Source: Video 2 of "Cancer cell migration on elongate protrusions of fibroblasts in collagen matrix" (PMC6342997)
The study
The authors grow human cancer cell lines together with human fibroblasts, on flat dishes and in three-dimensional collagen gel, and use time-lapse imaging, blocking antibodies, gene knockdown and immunostaining to examine how the two cell types interact.

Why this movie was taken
It is part of the basic description of flat (2D) co-cultures, without inhibitors or knockdown. WI-38 human fetal lung fibroblasts were grown to semi-confluence, then GFP-labelled A549 human lung adenocarcinoma cells were added on top. A companion movie uses Panc-1 pancreatic cancer cells instead. Single panel: phase contrast merged with the GFP signal. Green marks the A549 cells; the fibroblasts are unlabelled and seen by phase contrast only, although the whole background looks green in the merged image. Images were taken at 5-min intervals; the printed clock runs from 0h00m to 3h00m. Open arrows mark two cancer cells chosen by the authors. Scale bar 50 µm.

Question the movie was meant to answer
How do the shape and position of A549 cells change, if at all, over time after they are placed on a fibroblast culture?

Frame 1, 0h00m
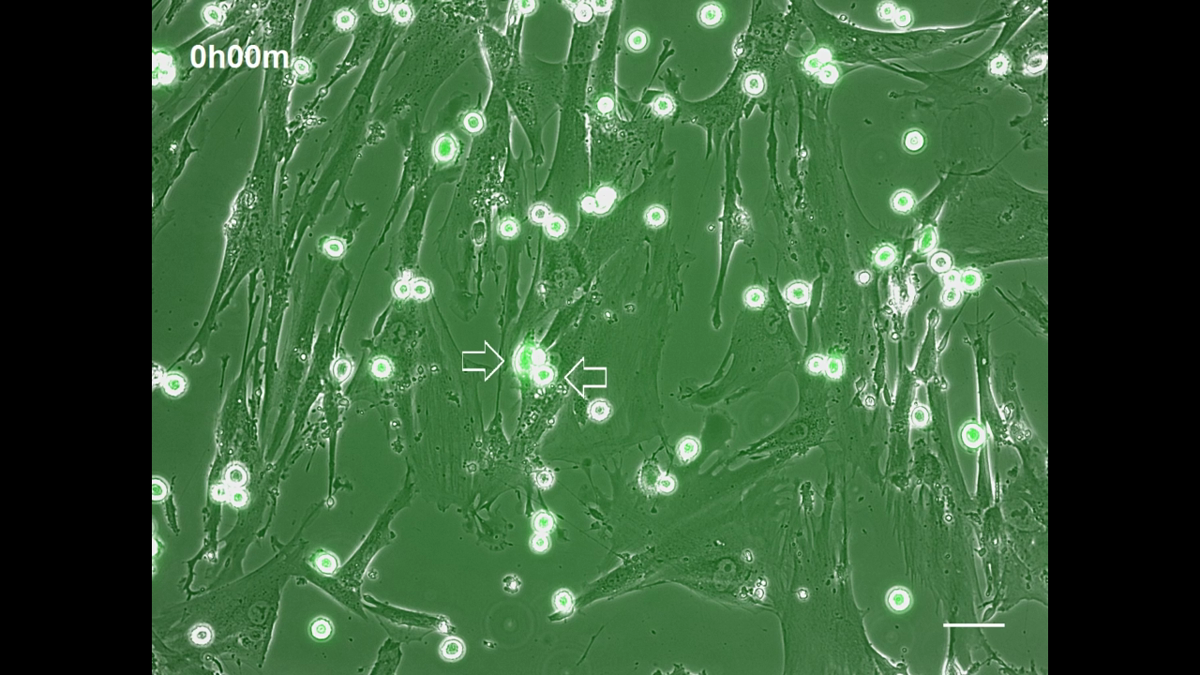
A549 lung adenocarcinoma cells have just been seeded, as single cells and small clumps, onto living WI-38 lung fibroblasts, and nearly all are still in the rounded state of suspended cells. Their cortical actomyosin holds them as near-spheres, so they carry GFP inside a bright phase halo and show almost no lamella. The fibroblasts beneath are fully adherent: long, thin spindles in roughly parallel bundles alongside broad, very flat cells with visible nuclei. The layer is semi-confluent, so bare dish remains in the gaps, and A549 cells have settled both there and on fibroblast bodies and edges.

In other work, a carcinoma cell landing on a surface engages integrins with matrix, or cadherins with a neighbour, then pushes out actin-driven protrusions and flattens over minutes to hours. Here the surface offers dish, fibroblast-deposited matrix and fibroblast membrane, so the movie can show whether A549 cells stay on top, spread, crawl along fibroblasts or move between or under them.

The two arrowed cells sit in a tight clump over a fibroblast-rich strip. One is round; the other is elongated with strong GFP, probably already starting to attach. A single frame cannot show whether any cell is firmly adherent or moving.

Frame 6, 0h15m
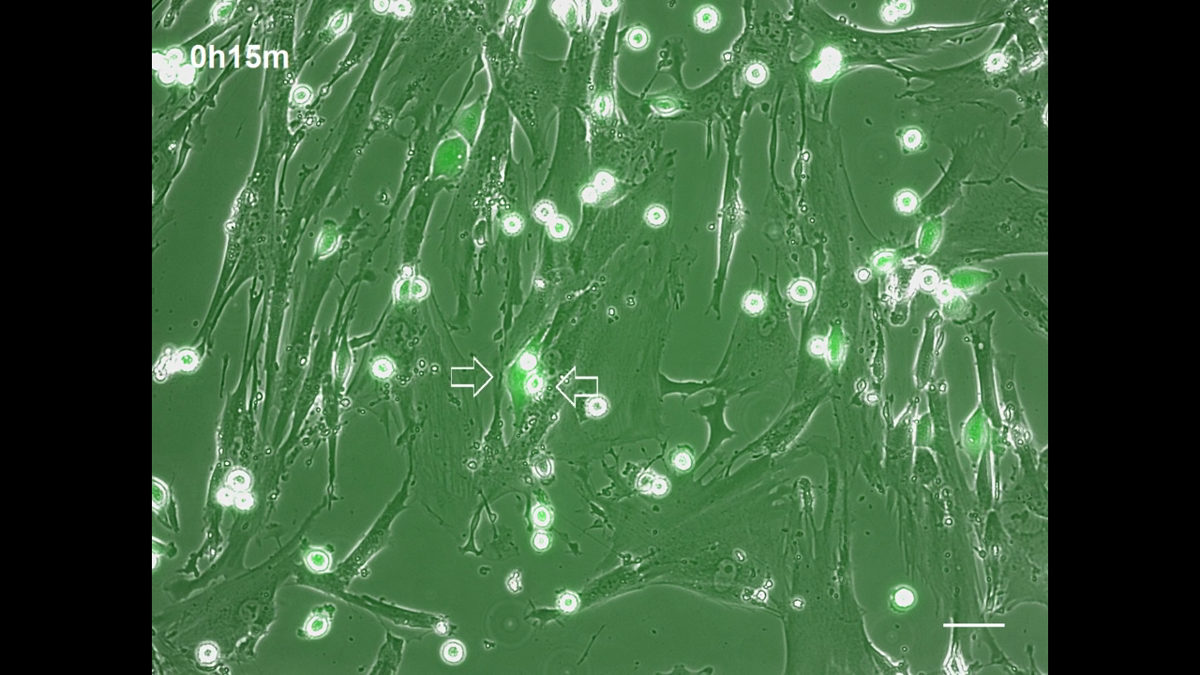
A subset of A549 cells is now switching from rounded to spread, and the switch is quick and unsynchronised. In a pair near a fibroblast edge, one cell loses its halo and flattens within about 5-10 min; its neighbour follows by 15 min, tapering along the fibroblast border. Several others, mostly beside or between fibroblasts, become spindles with pointed ends along the local fibroblast axis. Of the arrowed cells, the left has flattened further, supporting early attachment, while the right stays round.

Losing the halo means the cell has become thinner; probably integrins have engaged, letting Rac/Arp2/3-driven actin protrusion outpace cortical tension. Such speed would fit fibronectin and collagen already laid down by the fibroblasts, with their edges guiding elongation. Many cells, including some on bare dish and some on broad fibroblast bodies, remain round, so local contact or cell state may matter. Phase contrast cannot yet show whether the flattened cells lie on, between or under fibroblasts.

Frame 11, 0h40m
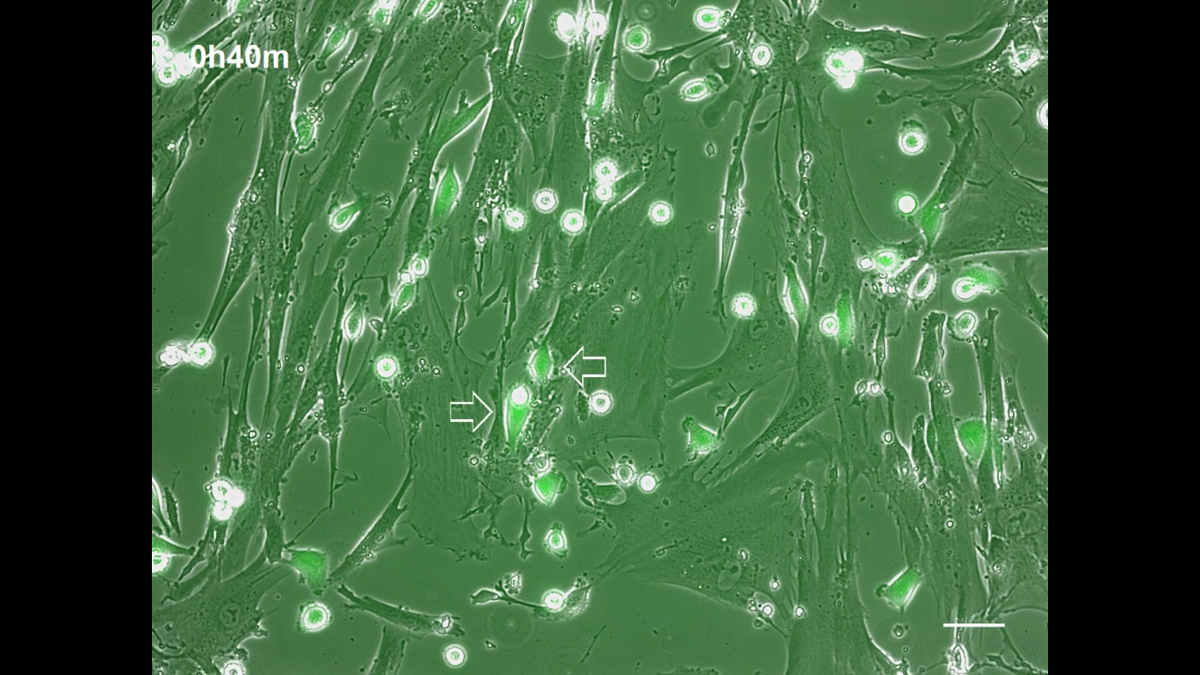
The A549 cells are now moving as well as spreading, so attachment has become firm enough to bear traction. The right arrowed cell loses its rounded form by about 0h25m, becomes a spindle and slides away along the fibroblast strip, while the left one shifts the opposite way. They end roughly 55 µm apart, with a round cell still riding on the left one. The spread pair farther up also separates along the fibroblast axis. Probably actin protrusion at one end, integrin adhesion and myosin contraction drive this, with weak cell-cell adhesion letting neighbours part.

Shape appears to follow the substrate: cells among fibroblasts form spindles, whereas several in open gaps become broad fans or polygons. Fibroblast contact is therefore not required for spreading, but probably channels it. Spreading is also reversible: one cell between fibroblasts flattens by 0h25m, then regains a halo and shortens by 0h40m. Many cells remain round, and their layering relative to the fibroblasts is still unresolved.

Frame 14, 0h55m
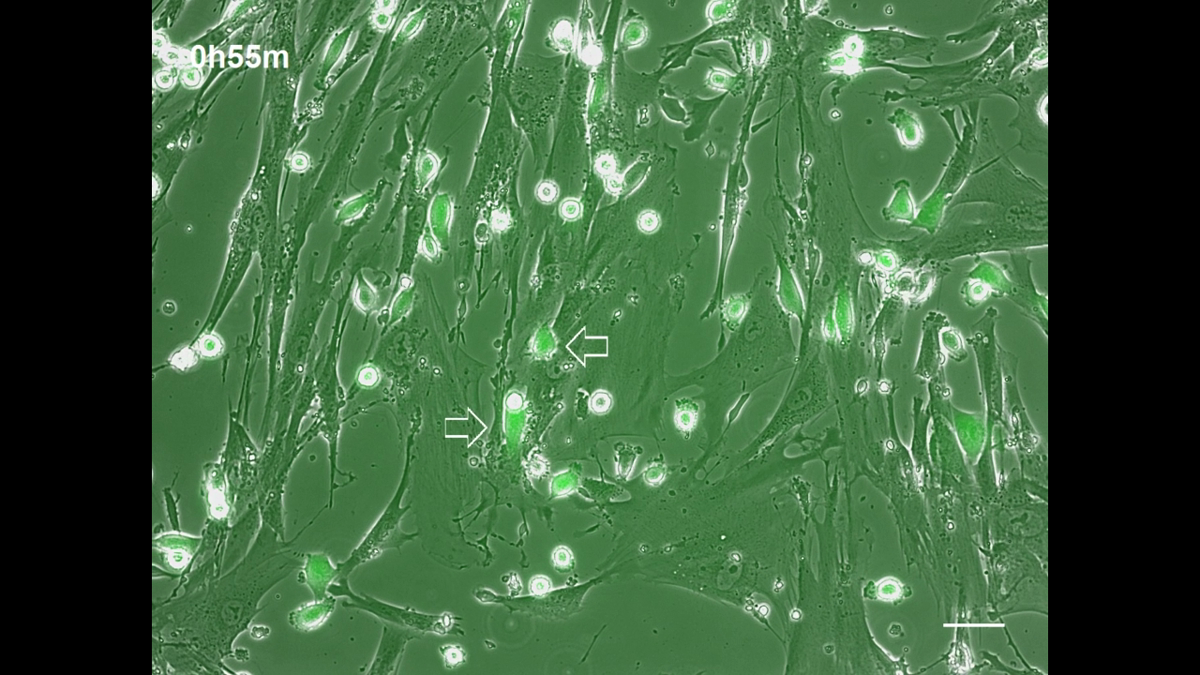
The A549 cells are cycling between spreading and retraction while they crawl, so early adhesion looks dynamic rather than one-way. The arrowed cells keep separating along the fibroblast strip, now about 80 µm apart. The right one shortens into a broader body with a ragged, ruffled-looking margin but stays tapered toward the fibroblast process ahead. The left one loses more of its halo as it advances with the round cell still on its rear, so it is thinning, though whether it is slipping under a fibroblast remains open.

Elsewhere, two polygonal cells in gaps and a long spindle on a fibroblast edge pull back into compact, haloed bodies within 5-15 min. This qualifies my earlier link between shape and substrate: both shapes can be transient. Probably myosin contraction is winning over still-immature integrin adhesions. Meanwhile, round cells beside already-spread A549 neighbours flatten, one into a spindle alongside its neighbour and another into a teardrop. The fibroblast framework barely shifts, so the tumour cells are doing most of the moving.

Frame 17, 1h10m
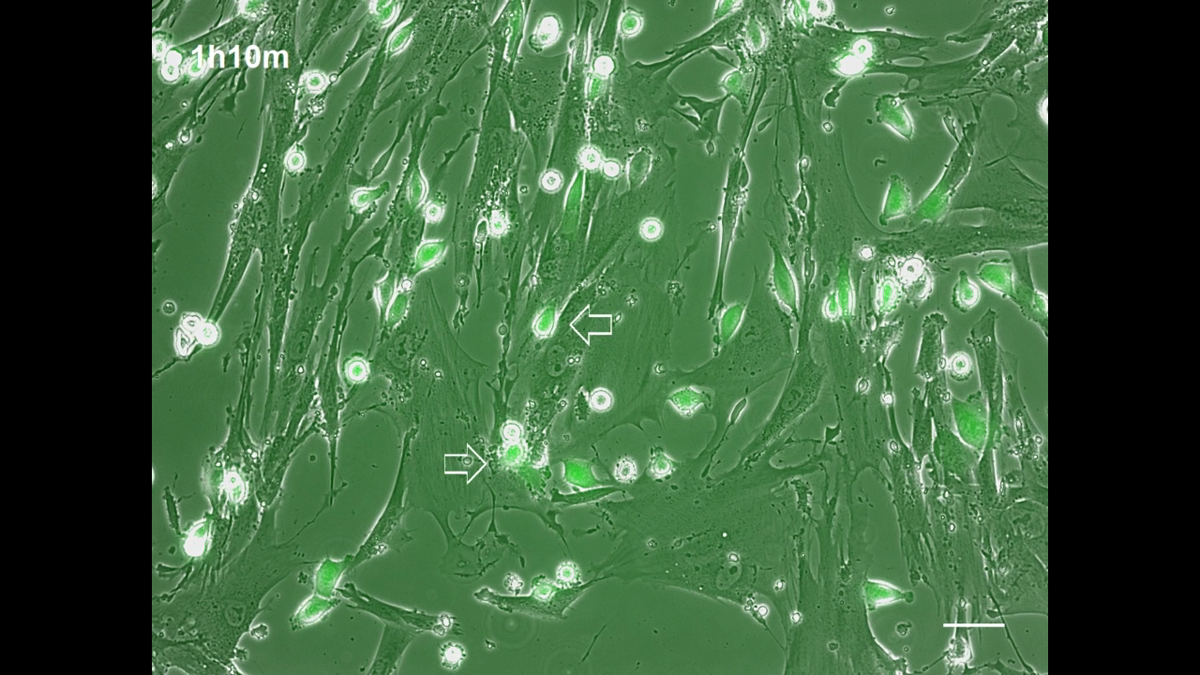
The A549 cells are still spreading and crawling, and the left arrowed cell now shows protrusion and body contraction as separate steps. Over about 10 min its front thins into a broad, weakly fluorescent lamella over the fibroblast-rich strip; then, within 5 min, the trailing body pulls into a compact, haloed bulge behind that lamella, with the round cell carried along. Probably actin polymerisation extends the front while myosin draws the rear toward new adhesions. The right arrowed cell advances the other way, tapering along a fibroblast process, so the two are now roughly 130 µm apart.

Spreading is recruiting more cells: one near-sphere becomes a long spindle within 15 min, its leading half dim and without a halo while its rear keeps one. That half may be wedging under a fibroblast, or may simply be thin. Others elongate on a fibroblast edge or flatten in gaps. One spread cell rounds up, so reversal persists, and several cells have never spread.

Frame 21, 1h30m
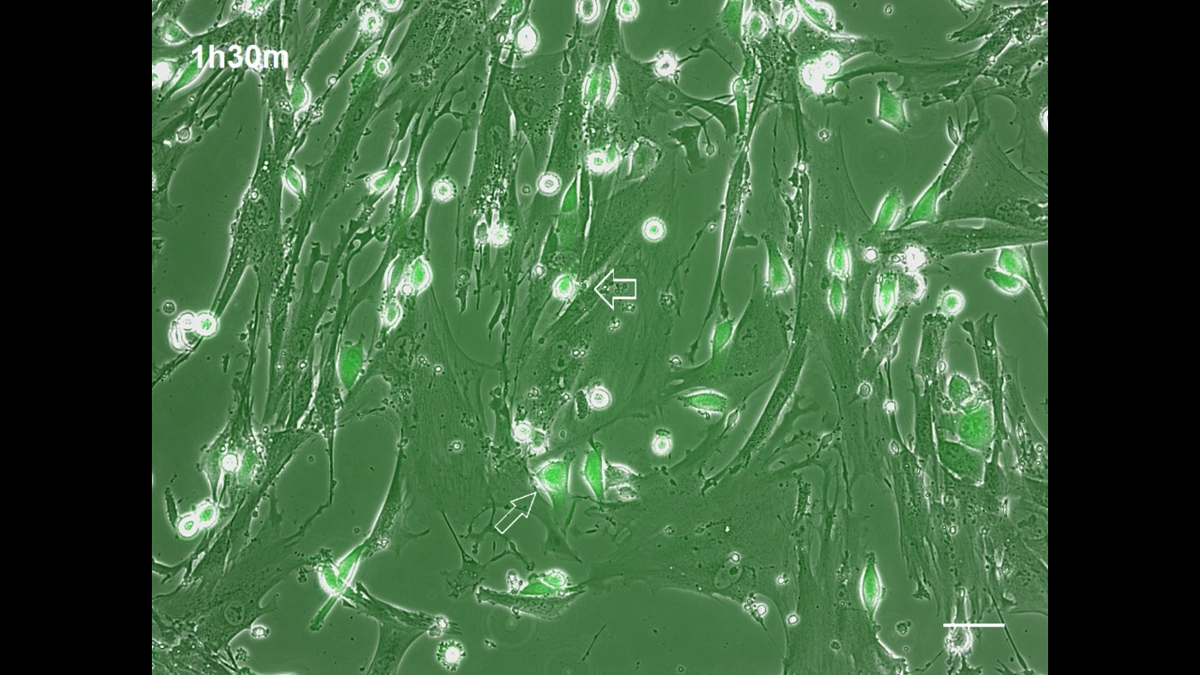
The A549 cells keep converting rounded bodies into traction-bearing ones, and the left arrowed cell completes the step begun earlier. Its haloed rear empties into the lamella by about 1h20m, and by 1h30m it is a flat, polygonal cell that has crawled clear of its round passenger, left behind near the fibroblast strip. That contact was therefore weak or easily broken. The right arrowed cell continues the other way along its fibroblast process but shortens into a compact, haloed body, so migration does not require sustained elongation. The two are now about 170 µm apart.

Next to the left arrowed cell, a spread neighbour narrows while a round cell with little GFP fans out. Another sphere flattens in a gap within 5-10 min.

The spindle with a dim leading half now shows a sharp border between a bright, haloed part and a dim part beside fibroblast edges. This strengthens the case for wedging beneath a fibroblast, although thinning alone remains possible without depth information.

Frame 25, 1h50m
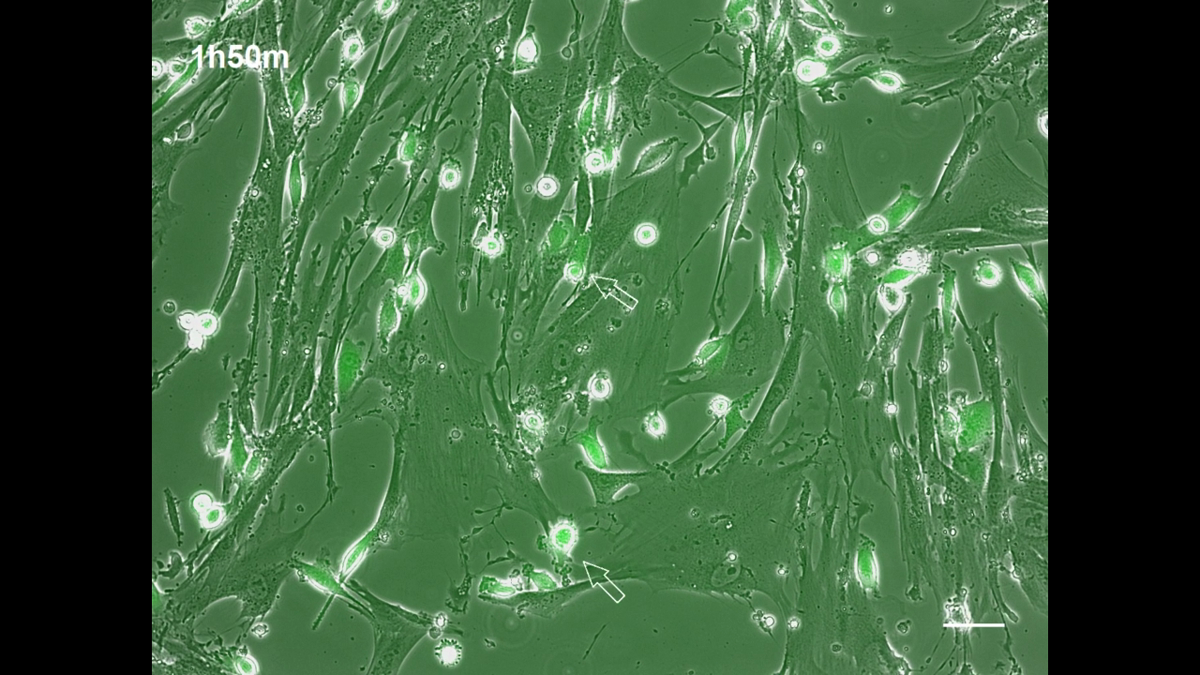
The two arrowed A549 cells keep separating, to about 230 µm, but now show different modes. The left one crawls about 45 µm along a fibroblast border, pulling into a haloed body by 1h40m, re-elongating by 1h45m, then rounding again by 1h50m. It has therefore lost its flat polygonal form while still advancing, probably as myosin tension releases young adhesions.

The right one is near-spherical until about 1h40m, then sends a halo-free, GFP-positive front along the fibroblast edge, leaving a small haloed rear. Just ahead, a spindle empties its bright, haloed part into its dim part, becoming entirely flat. Two neighbours flattening like this in a fibroblast-rich strip fits serial insertion under or between fibroblasts, though thinning on top is not excluded.

A spindle in a gap rounds within 5 min, but by 1h45m–1h50m a GFP-positive lamella spreads from the sphere along the nearby fibroblast edge, so its retraction is already giving way to a new protrusion. The low-GFP cell that fanned out earlier is now broad, dark and thin-armed, so it may be a re-spreading fibroblast rather than a tumour cell.

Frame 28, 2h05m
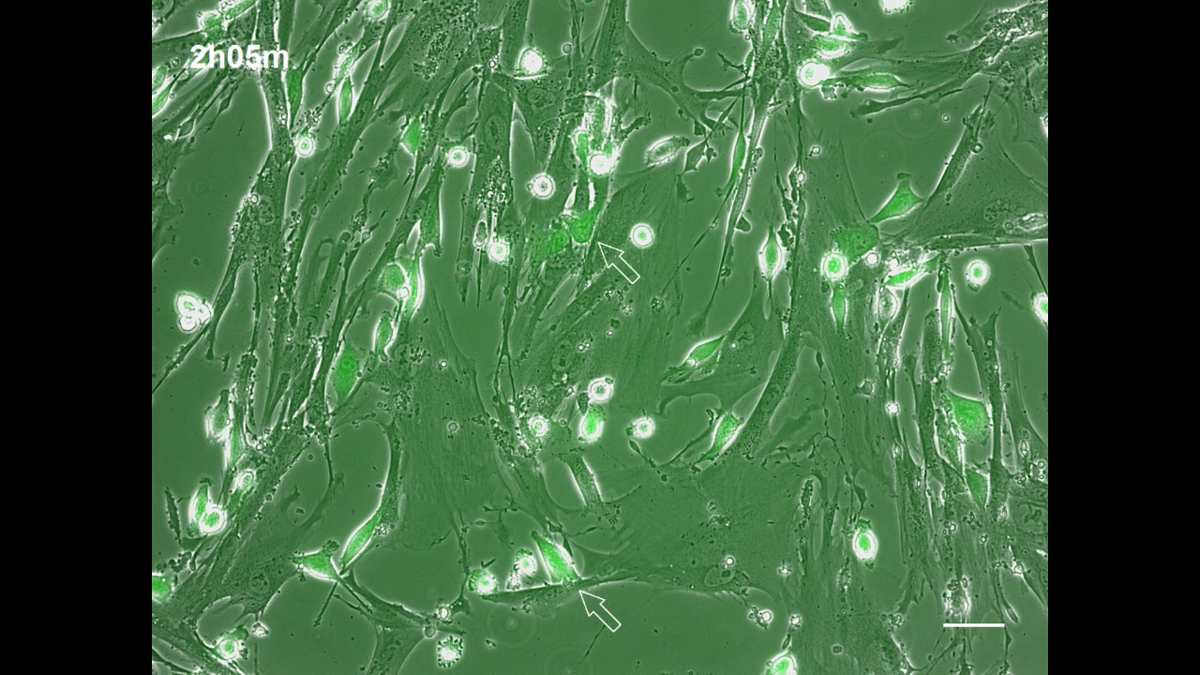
The A549 cells are now in two states, flat among fibroblasts or cycling between round and spread. The right arrowed cell drains its haloed rear into its front by about 2h00m, then stays flat and halo-free to 2h05m, having advanced about 25 µm along the fibroblast strip beside its equally flat neighbour. This fits insertion under or between fibroblasts, where confinement and matrix contact could stabilise adhesion, but 5–10 min of flatness is too short to call stable and depth is still not shown.

The left arrowed cell re-spreads from a sphere: it extends toward a fibroblast edge by 1h55m and becomes a spindle by 2h05m, but its strong lateral halo shows it remains thick. Two A549 cells alongside it round up. The pair is now roughly 275 µm apart.

Farther along, the gap cell that had rounded earlier empties its sphere into its lamella within 5 min, then becomes a haloed spindle along a fibroblast edge. Such emptying therefore does not by itself prove insertion. The low-GFP cell narrows sharply as an adjacent A549 spindle retracts, so their contact may have been holding it stretched.

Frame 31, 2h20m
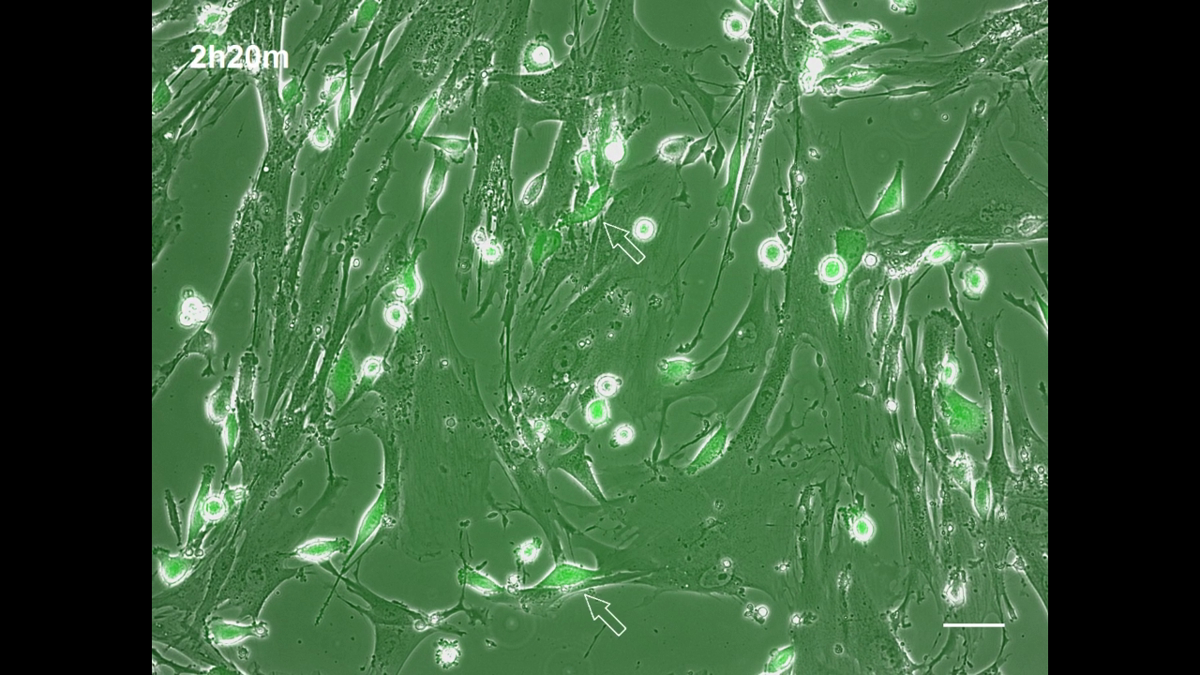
The A549 cells still fall into two groups, but the flat state proves reversible for some. The right arrowed cell stays thin and almost halo-free while reshaping from a compact polygon into a curved spindle along the fibroblast strip, pulling clear of its flat neighbour. It is therefore still motile, either squeezing between or under fibroblasts or spread thinly on top of them. The left arrowed cell broadens its base on a fibroblast edge by 2h10m, then swings its axis onto that process by 2h15m. It keeps a strong halo, consistent with crawling along the edge rather than inserting. The pair is now about 310 µm apart.

Another flat, dim cell between fibroblasts regains a halo by 2h10m and becomes a thick spindle, either re-emerging or simply contracting. Two spheres elongate near fibroblasts while several spindles round up. For most, adhesion and cortical tension are probably closely balanced. One is different in its completeness: a long spindle beside a fibroblast edge shortens from 2h05m, withdraws both ends and is a smooth, halo-ringed sphere by 2h20m, so mitotic rounding is possible there.

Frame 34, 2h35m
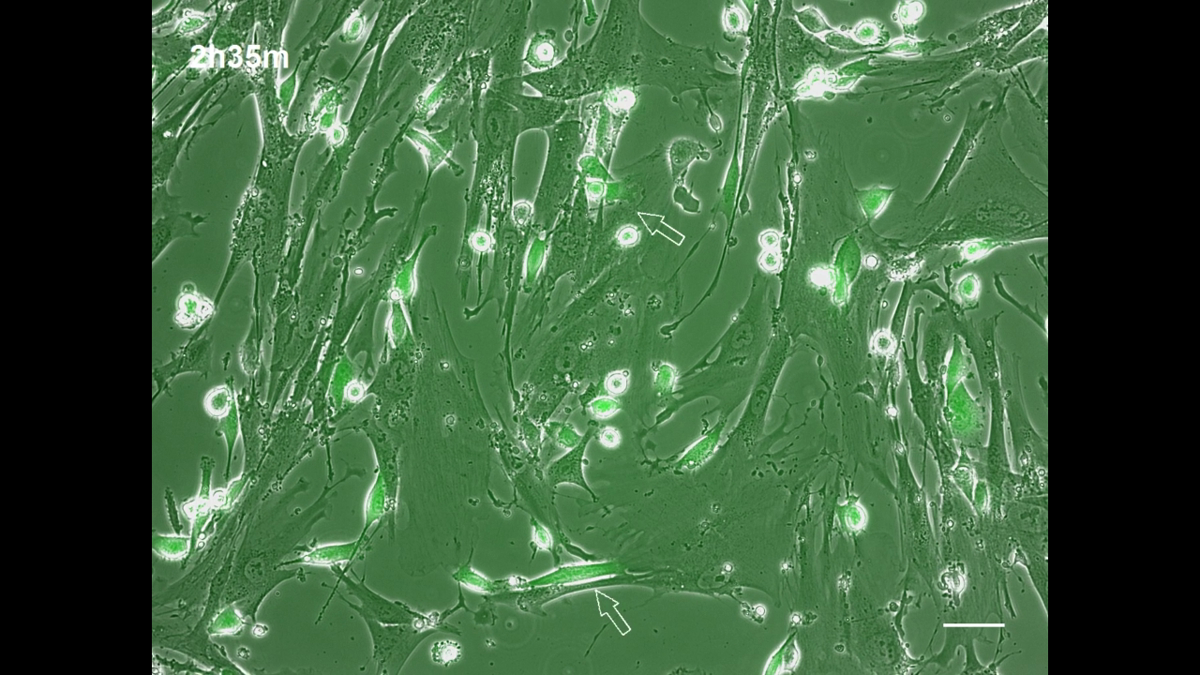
The arrowed A549 cells remain motile, but the flat state looks less secure. The right one shortens by 2h25m. By 2h30m a compact, haloed GFP body abuts a dim, halo-free front that reaches farther across the fibroblast layer by 2h35m. The body is probably its contracted rear, with only the front inserted or merely thin; alternatively, a neighbour has climbed onto it. The left one stretches into a thin spindle along its fibroblast process, probably guided by aligned adhesions, and its strong lateral halo still argues against insertion. They are about 320 µm apart.

The right cell's former flat neighbour narrows and regains a halo by 2h30m, so its flatness was not lasting; it has either re-emerged or thickened on top. Elsewhere, one sphere spreads beside an already-spread A549 cell.

The former spindle that had drawn into a smooth sphere beside a fibroblast edge now splits, between 2h25m and 2h30m, into two smaller spheres that both carry GFP, one of them blebbing. Rounding, cleavage and two GFP-positive products make this almost certainly an A549 cell dividing, although DNA is not labelled. So a cell that has attached and spread among fibroblasts can round up for mitosis, and not every sphere is a failed or lost attachment.

